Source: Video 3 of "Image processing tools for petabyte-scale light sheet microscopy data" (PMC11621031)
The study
The authors build software to process very large light sheet microscopy datasets (reading and writing, deskewing, deconvolution, stitching) and apply it to several kinds of sample.

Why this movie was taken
It is a screen recording of a user exploring a 3D time series in NVIDIA IndeX. The cells are cultured, untreated LLC-PK1 pig kidney epithelial cells imaged live by lattice light sheet microscopy at 37 °C. Blue is H2B-mCherry (chromosomes, nuclei). Orange is an Emerald-tagged endoplasmic reticulum marker (called Connexin in the caption, Calnexin in the methods). The coverslips were coated with 200-nm fluorescent beads. The grey panel at left is the software's controls; the cells are in the single view at right. The view changes between the whole field and close-ups, so apparent size changes are not all biological. Forty time points (62 to 101 of a longer series), taken 89 s apart, are shown; the recording is sped up 2.5 times. The full field is about 1,015 × 378 × 15.2 µm. No scale bar or specimen clock is seen in the two frames checked.

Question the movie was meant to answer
What can be seen of the cells, their nuclei and their endoplasmic reticulum over time, from the whole field down to single cells?

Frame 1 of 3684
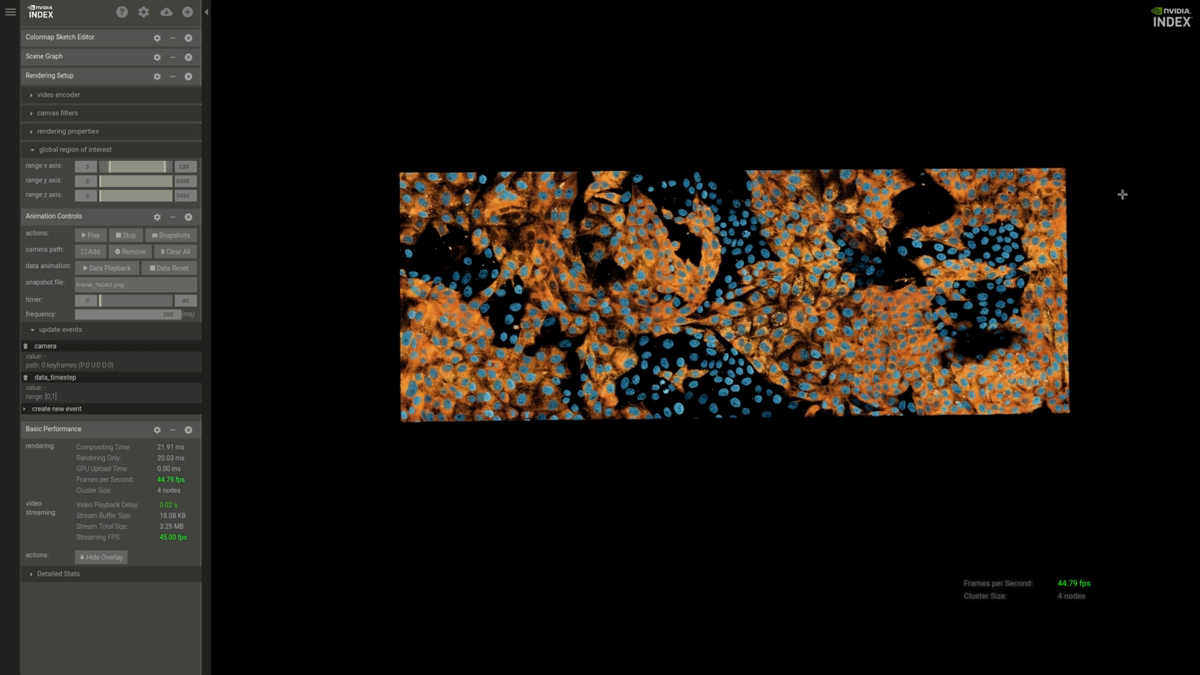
LLC-PK1 cells, an epithelial line from pig kidney, grow as a sheet on the coverslip, held together by cell-cell junctions and renewed by division. H2B-mCherry is built into nucleosomes, so it reports chromatin: smooth ovals in interphase, compact plates or paired masses in mitosis. The Emerald marker fills the cytoplasm and spares the nuclei, as expected of calnexin, an ER membrane chaperone that helps fold glycoproteins; connexin would instead concentrate at cell contacts. The time series, at 89 s per step, is fast enough to follow mitosis and cell migration, while reshaping of single ER tubules is usually quicker.

At the start the sheet is nearly confluent but patchy. Most nuclei are oval and so in interphase; mitotic stages cannot be judged reliably at this scale. Several dark areas still hold evenly spaced nuclei, so cells occupy them but show little or no ER marker. Because these cells sit in groups with sharp borders, they are probably clones that lost or silenced the Emerald construct. Other areas lack both labels and are probably true gaps, such as the rounded hole near one edge of the field. Elsewhere, stretched, labelled cells run as strands between dark areas, suggesting spreading or tension within the sheet.

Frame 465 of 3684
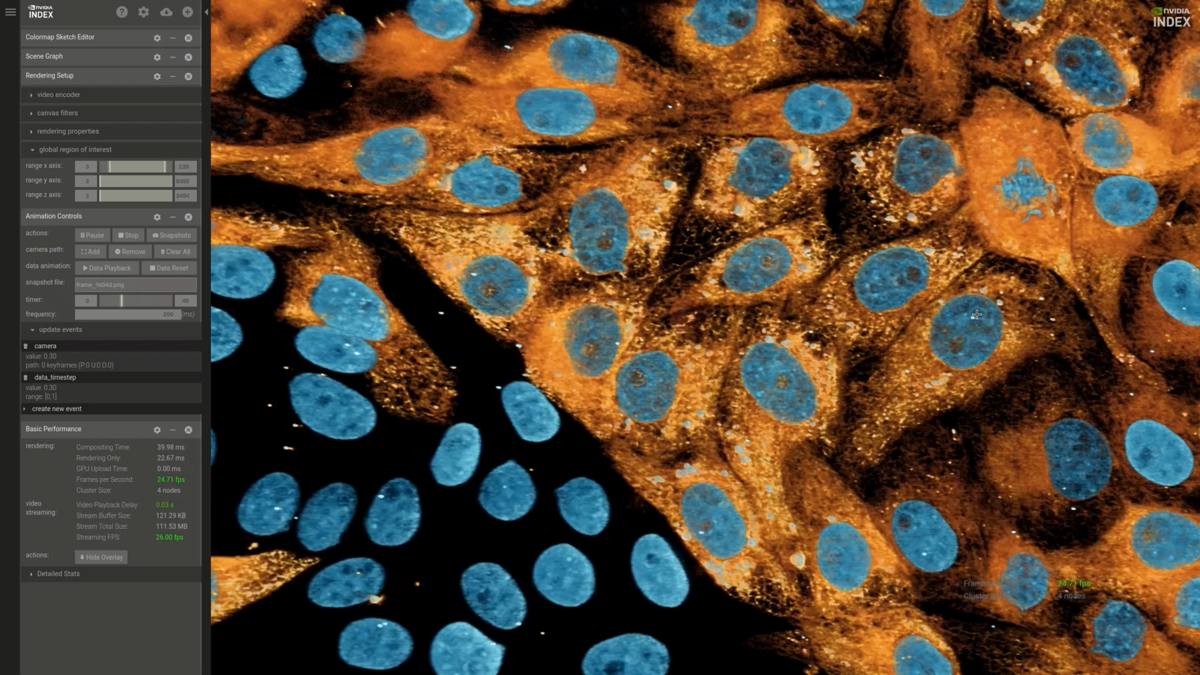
The sheet is dividing while most of its cells stay in interphase, and one Emerald-positive cell loses its nuclear outline as it enters prometaphase. Early in the series its H2B is grainy in an intact oval; by 0.14 on the series timer it has resolved into thick threads still filling that oval; by 0.30, about 9 minutes later, the chromosomes form a ragged rosette with projecting arms and no smooth outline. The nuclear envelope has therefore probably broken down, letting spindle microtubules gather the chromosomes. ER is already dense around the nucleus while the threads form, and fills the cytoplasm around the rosette.

Emerald-negative cells divide too: during the approach, two compact, jagged chromatin masses lie side by side late in the series (0.90 to 0.97), as expected for newly separated sister sets. Losing the ER marker therefore does not stop mitosis.

Interphase nuclei have H2B-poor holes, probably nucleoli. ER is densest around many nuclei and thins to a granular mesh in spread cell margins, where the cytoplasm is probably thinner. Nuclei right up to the sharp ER border support the silenced-clone idea. Isolated specks may be coverslip beads.

The series is held at its first time point, then restarts during this interval, so migration cannot be judged.

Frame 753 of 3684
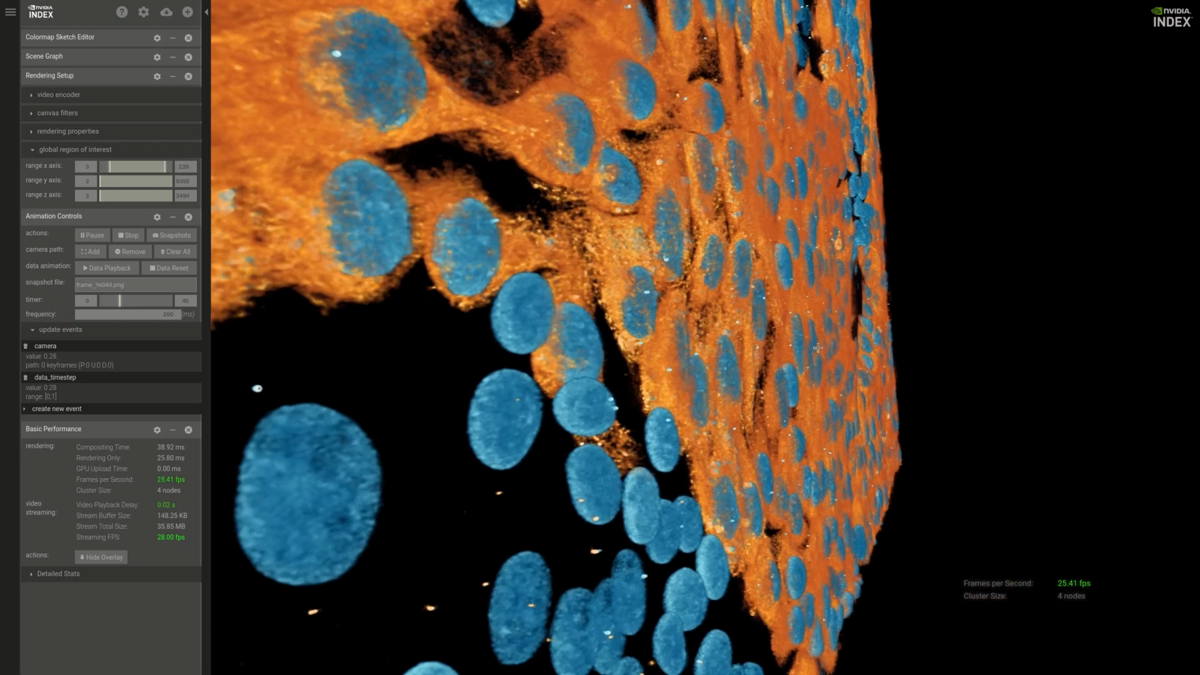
The ER-labelled mitotic cell completes chromosome segregation, and its anaphase is seen directly. On the series timer its ragged rosette (0.30) tightens into a compact mass by 0.52; at 0.55 two parallel sets stand apart with long chromosome arms stretched between them; by 0.68 the ER body is pinched into two adjoining cells with small, irregular H2B masses. Rosette to anaphase therefore takes about 15 minutes, so the earlier rosette was in prometaphase. The arms trail because kinetochores lead toward the poles; the pinch is probably an actomyosin furrow. Later the daughters' chromatin becomes rounder within ER, fitting envelope rebuilding in telophase. The daughters lie side by side, so this division adds cells to the layer without stacking them.

An Emerald-negative cell divides as well. A single ragged chromosome mass (0.68) splits within about 4 minutes into two sets with trailing arms (0.75), which then draw into compact masses.

Seen obliquely, the sheet is thin and mostly one nucleus deep. The largest nucleus reflects perspective. The series has looped (0.28 now versus 0.30 before), so this view precedes those daughters.

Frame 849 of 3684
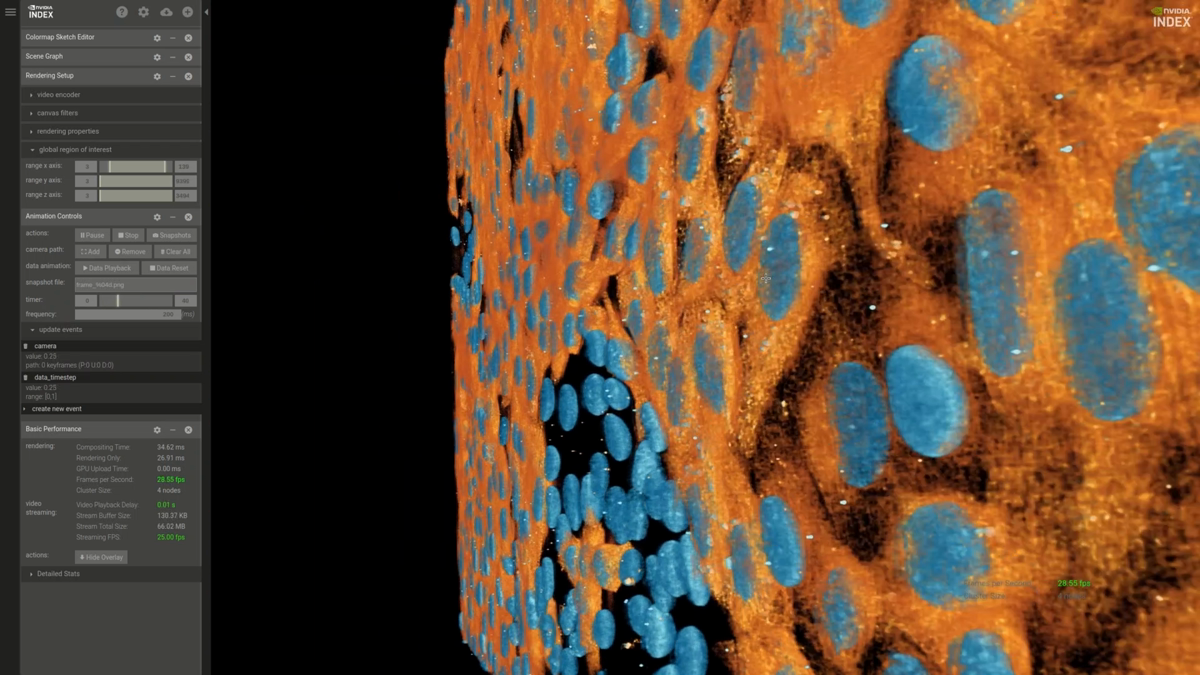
The sheet keeps its patchwork of ER-marker expression through most of another loop of the series. Nuclei packed against the Emerald-positive border still have little or no marker around them, so calnexin-Emerald is not visibly spreading between neighbours within the roughly one-hour series. Each cell makes its own membrane protein, so stable differences in expression would keep the border sharp. The populations are not fully separate, though: a tapered Emerald-positive cell reaches in among marker-poor nuclei, and a small positive group lies inside their territory. Local migration, or silencing that differs from cell to cell, could explain this, so the border need not enclose a pure clone.

Marker level also varies among positive cells. Here, dim, meshy cytoplasm adjoins bright cells, which probably reflects both expression and cell thickness. ER veils some nuclei while others look bare, fitting ER wrapped above or below the nucleus as well as around it.

The time value (0.25) is slightly earlier than before (0.28), so no net progress can be inferred.

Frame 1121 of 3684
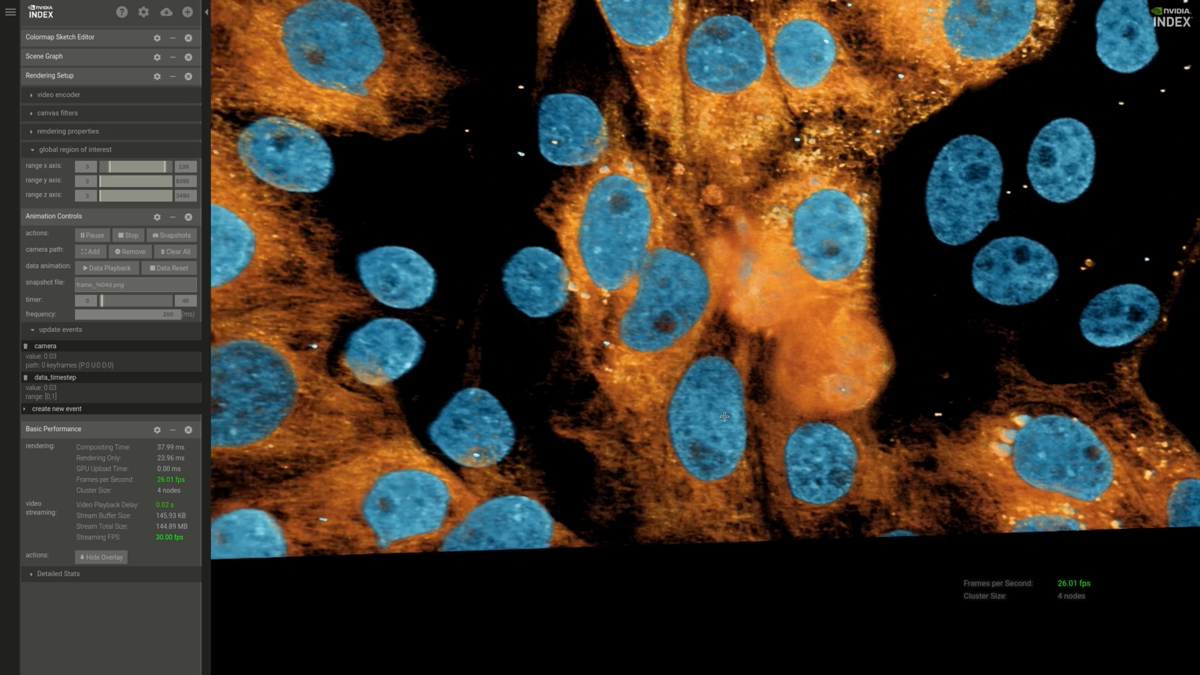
One Emerald-positive cell carries a cluster of about three small, round bodies beside its main nucleus, each pale with H2B signal and rimmed by ER marker. They could be micronuclei: chromosomes or fragments left behind at an earlier division and enclosed in their own ER-derived envelope. However, they carry strong signal in both channels, unlike the nucleus they touch, and smaller bodies of the same kind are scattered elsewhere in the cytoplasm. Lysosomes, engulfed debris or autofluorescent granules are therefore at least as likely; 200-nm beads would be far smaller.

Nearby, rounded, diffuse ER-rich masses show no clear chromatin. They may be cells or swellings bulging above the sheet, with any nucleus hidden.

Positive margins veil just one side of some marker-poor nuclei, so neighbours probably overlap at their edges, and a thin ER-containing process runs between other dark cells. In spread cells ER forms streaks, perhaps along microtubules.

A marker-poor cell replays a full chromosome separation as the series runs: one ragged mass at 0.63 on the timer, two sets with trailing arms at 0.77, and two compact masses at 0.86. Anaphase is thus over within about 14 minutes. The series has since looped (now 0.03), so this last view precedes that division.

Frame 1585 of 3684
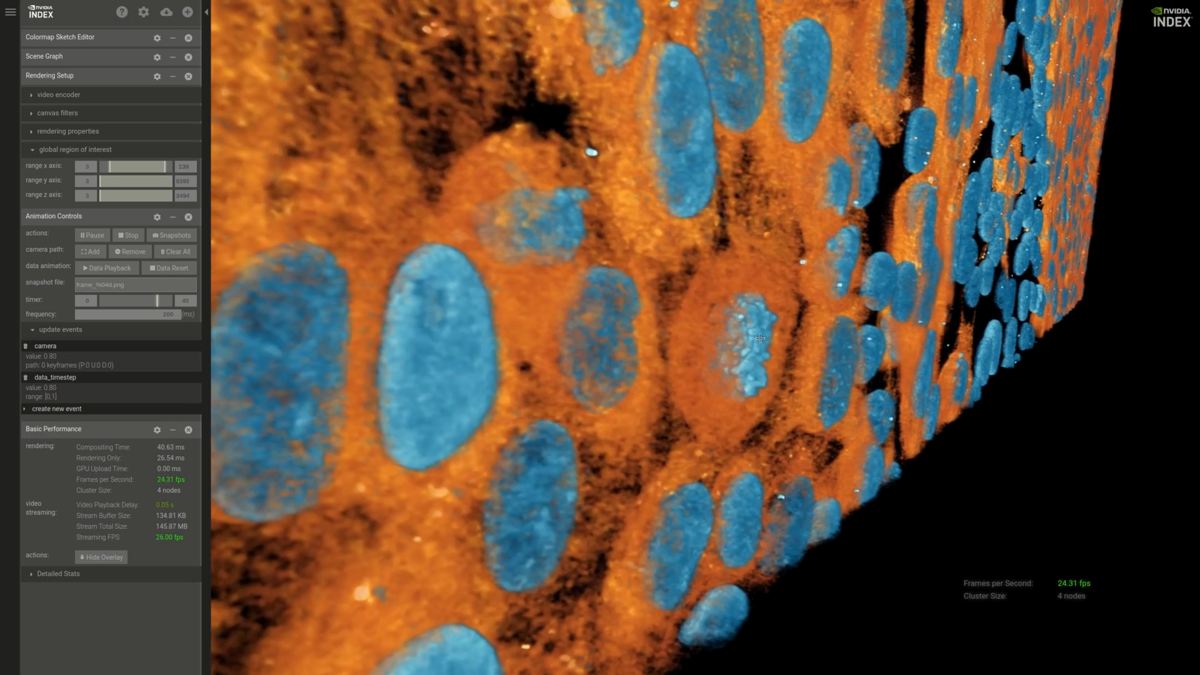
Three neighbouring cells in this patch enter and leave mitosis asynchronously. The recording loops, so I order the stages by the series timer. The first condenses its chromatin into thick threads inside a still-oval nucleus (by 0.28), which fits prophase, then holds a ragged mass in rounded, ER-rich cytoplasm. By 0.58 its chromosomes have split into two sets and the cell is already waisted, so cleavage is under way; by 0.65 there are two daughters. Their chromatin then becomes broader and smoother, fitting decondensation.

A second cell follows slightly later: its threads become a ragged mass by 0.42, and at 0.65 two sets lie apart with arms trailing toward each other, as expected in anaphase with kinetochores leading.

The third keeps a smooth oval nucleus until about 0.42, shows threads near 0.58 and holds a bumpy chromosome plate from about 0.65. It is the cell now showing that plate inside a rounded ER body (0.80). In earlier loops its two sets stand apart by 0.96, so separation follows soon, probably once the spindle checkpoint is satisfied. ER surrounds the plate but is sparse among the chromosomes, perhaps keeping membrane out of the spindle's way.

Most neighbours remain in interphase, so the sheet stays continuous.

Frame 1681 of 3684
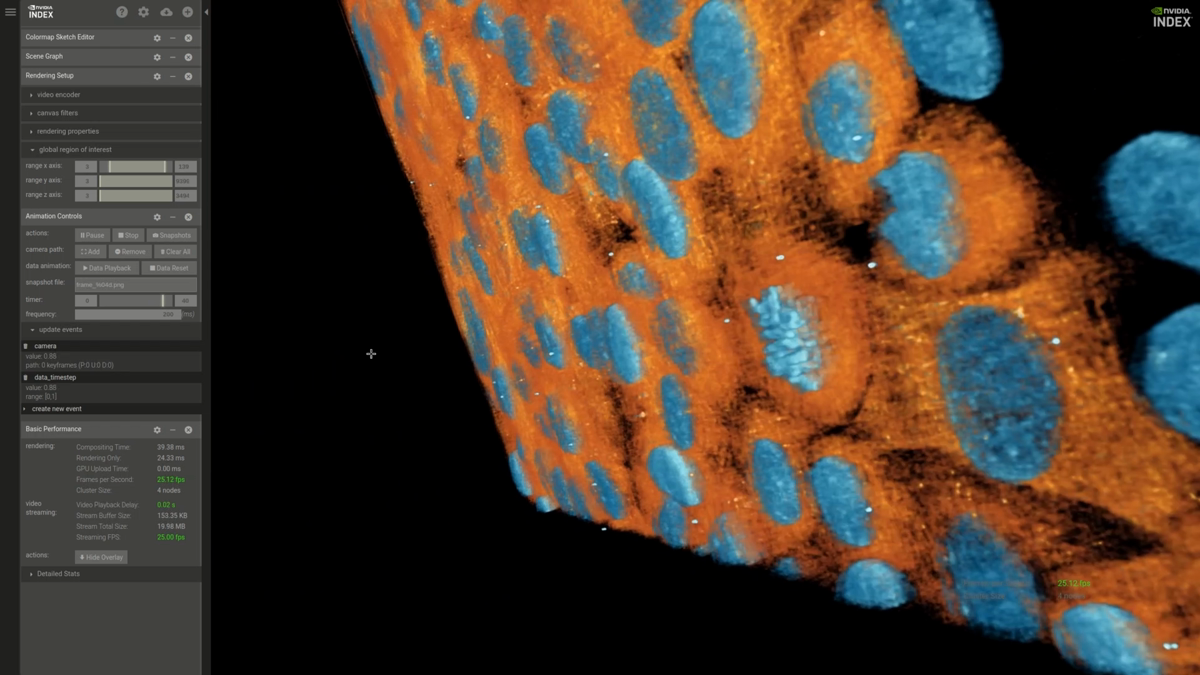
Three neighbouring Emerald-positive cells run through mitosis in staggered order, which a full further loop (timer 0.80, restart, then 0.88) confirms. The first goes from threaded chromatin to a ragged chromosome mass, then a thick plate (0.51), then two sets with arms still spanning them in a waisted cell (0.58), then two daughters (0.65). The second condenses later and becomes the pair of small separated masses. The third still has an interphase nucleus early on, condenses near mid-series and then holds its chromosomes in a plate.

That plate lasts from about 0.65 to at least 0.87, roughly 13 minutes, with finger-like arms projecting sideways. That fits late prometaphase and metaphase, with the checkpoint probably still unsatisfied for much of it. Before the restart the mass had already begun to look double at about 0.93, so chromatids probably part between these times. This cell's ER begins thin and widely spread, then gathers into a dense, rounded body, probably as adhesions loosen and cortical actomyosin tension rises, giving the spindle room. Meanwhile the first daughters' chromatin expands and smooths, though one nucleus stays lobed, consistent with early G1 reassembly.

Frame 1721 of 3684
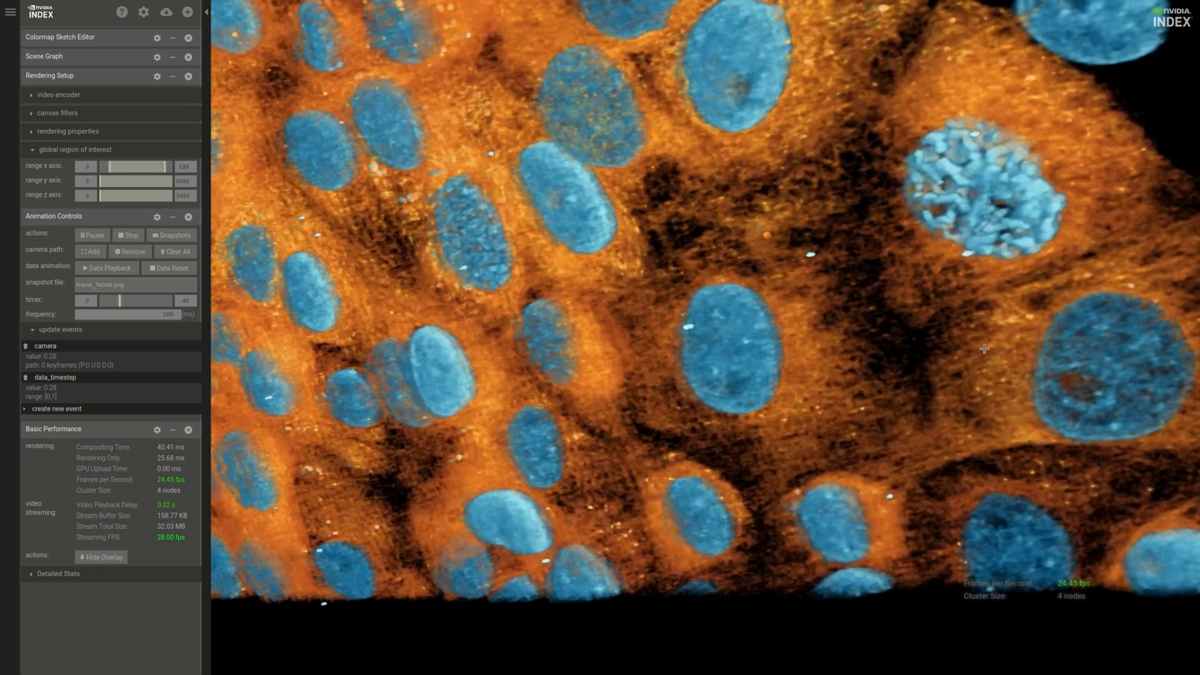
The third cell is in anaphase just before the series restarts: by 0.96 on the timer its single chromosome plate has become two parallel sets, as it did at the same point in earlier loops, so tilting of the plate does not explain the change. Separation therefore begins between about 0.87 and 0.96. Its checkpoint has presumably been satisfied and separase has cut the cohesin joining sister chromatids.

After the restart, the first cell replays its entry into mitosis. Its nucleus goes from smooth to grainy to thick, separate threads by 0.28, so visible condensation takes at most about 16 minutes. Condensin loop formation, driven by rising CDK1 activity, probably does this. The threads still fill an oval, which fits late prophase with the envelope intact or only just breaking. Its ER remains spread rather than gathered into a ball, so here chromatin compacts before the cell fully rounds.

The third cell's nucleus is still smooth now, confirming the stagger. Elsewhere one interphase nucleus overlies another, so the sheet is locally crowded.

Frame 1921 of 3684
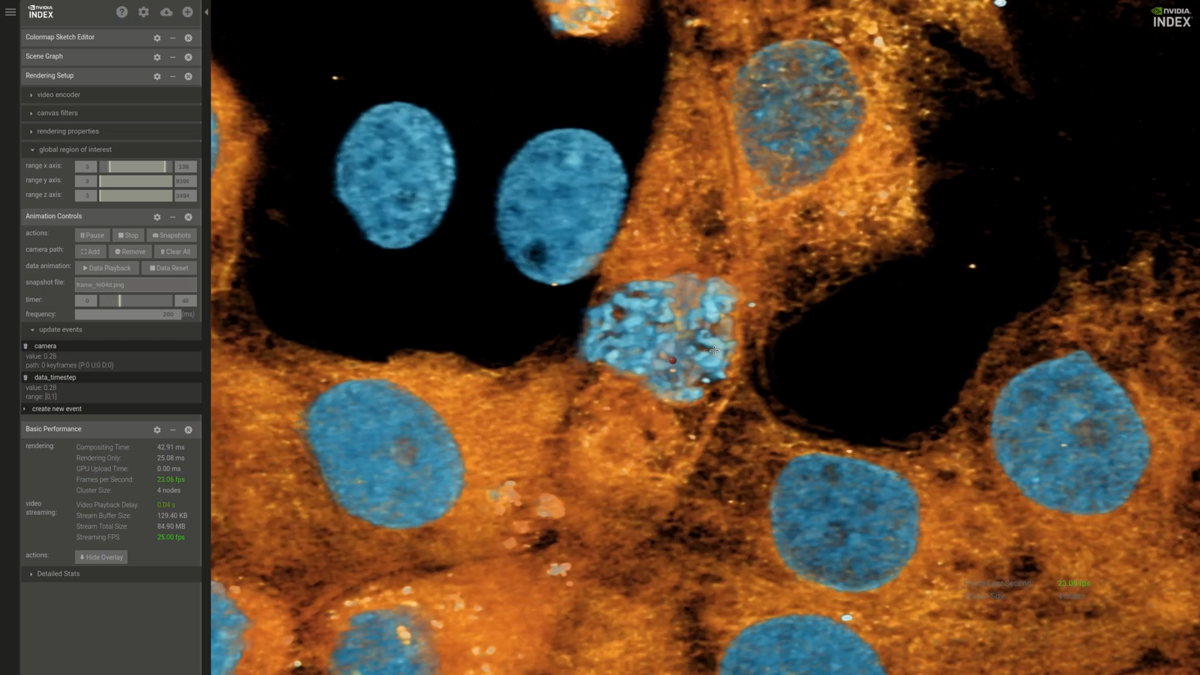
The three neighbours complete their staggered divisions in this loop. The third separates its chromosomes last: at about 0.93 two parallel sets lie apart with arms trailing between them, as in anaphase. The long arms are probably just trailing their kinetochores, though bridges are possible.

A fourth mitotic cell, in a narrow ER-positive strand beside two marker-poor interphase nuclei, divides abnormally. By mid-series (about 0.42 to 0.58) its ER is gathered into a smooth, tapered body around a ragged chromosome mass. At 0.70 that one mass has split into three sets with arms trailing toward a shared centre, a three-way anaphase. By 0.86 three small cells, each with its own compact chromatin, have been pinched apart. All three sets come from one chromosome mass, so a neighbour's nucleus moving in is excluded. The spindle was therefore very probably tripolar, perhaps from extra centrosomes or split poles, and would usually give daughters unequal chromosome sets. The series has now restarted (0.28), and the same cell again shows thick chromatin threads while its ER is stretched.

Nearby, a small rounded body carries clumped H2B and ER signal whenever it is in view. It is probably a dying or already dead cell.

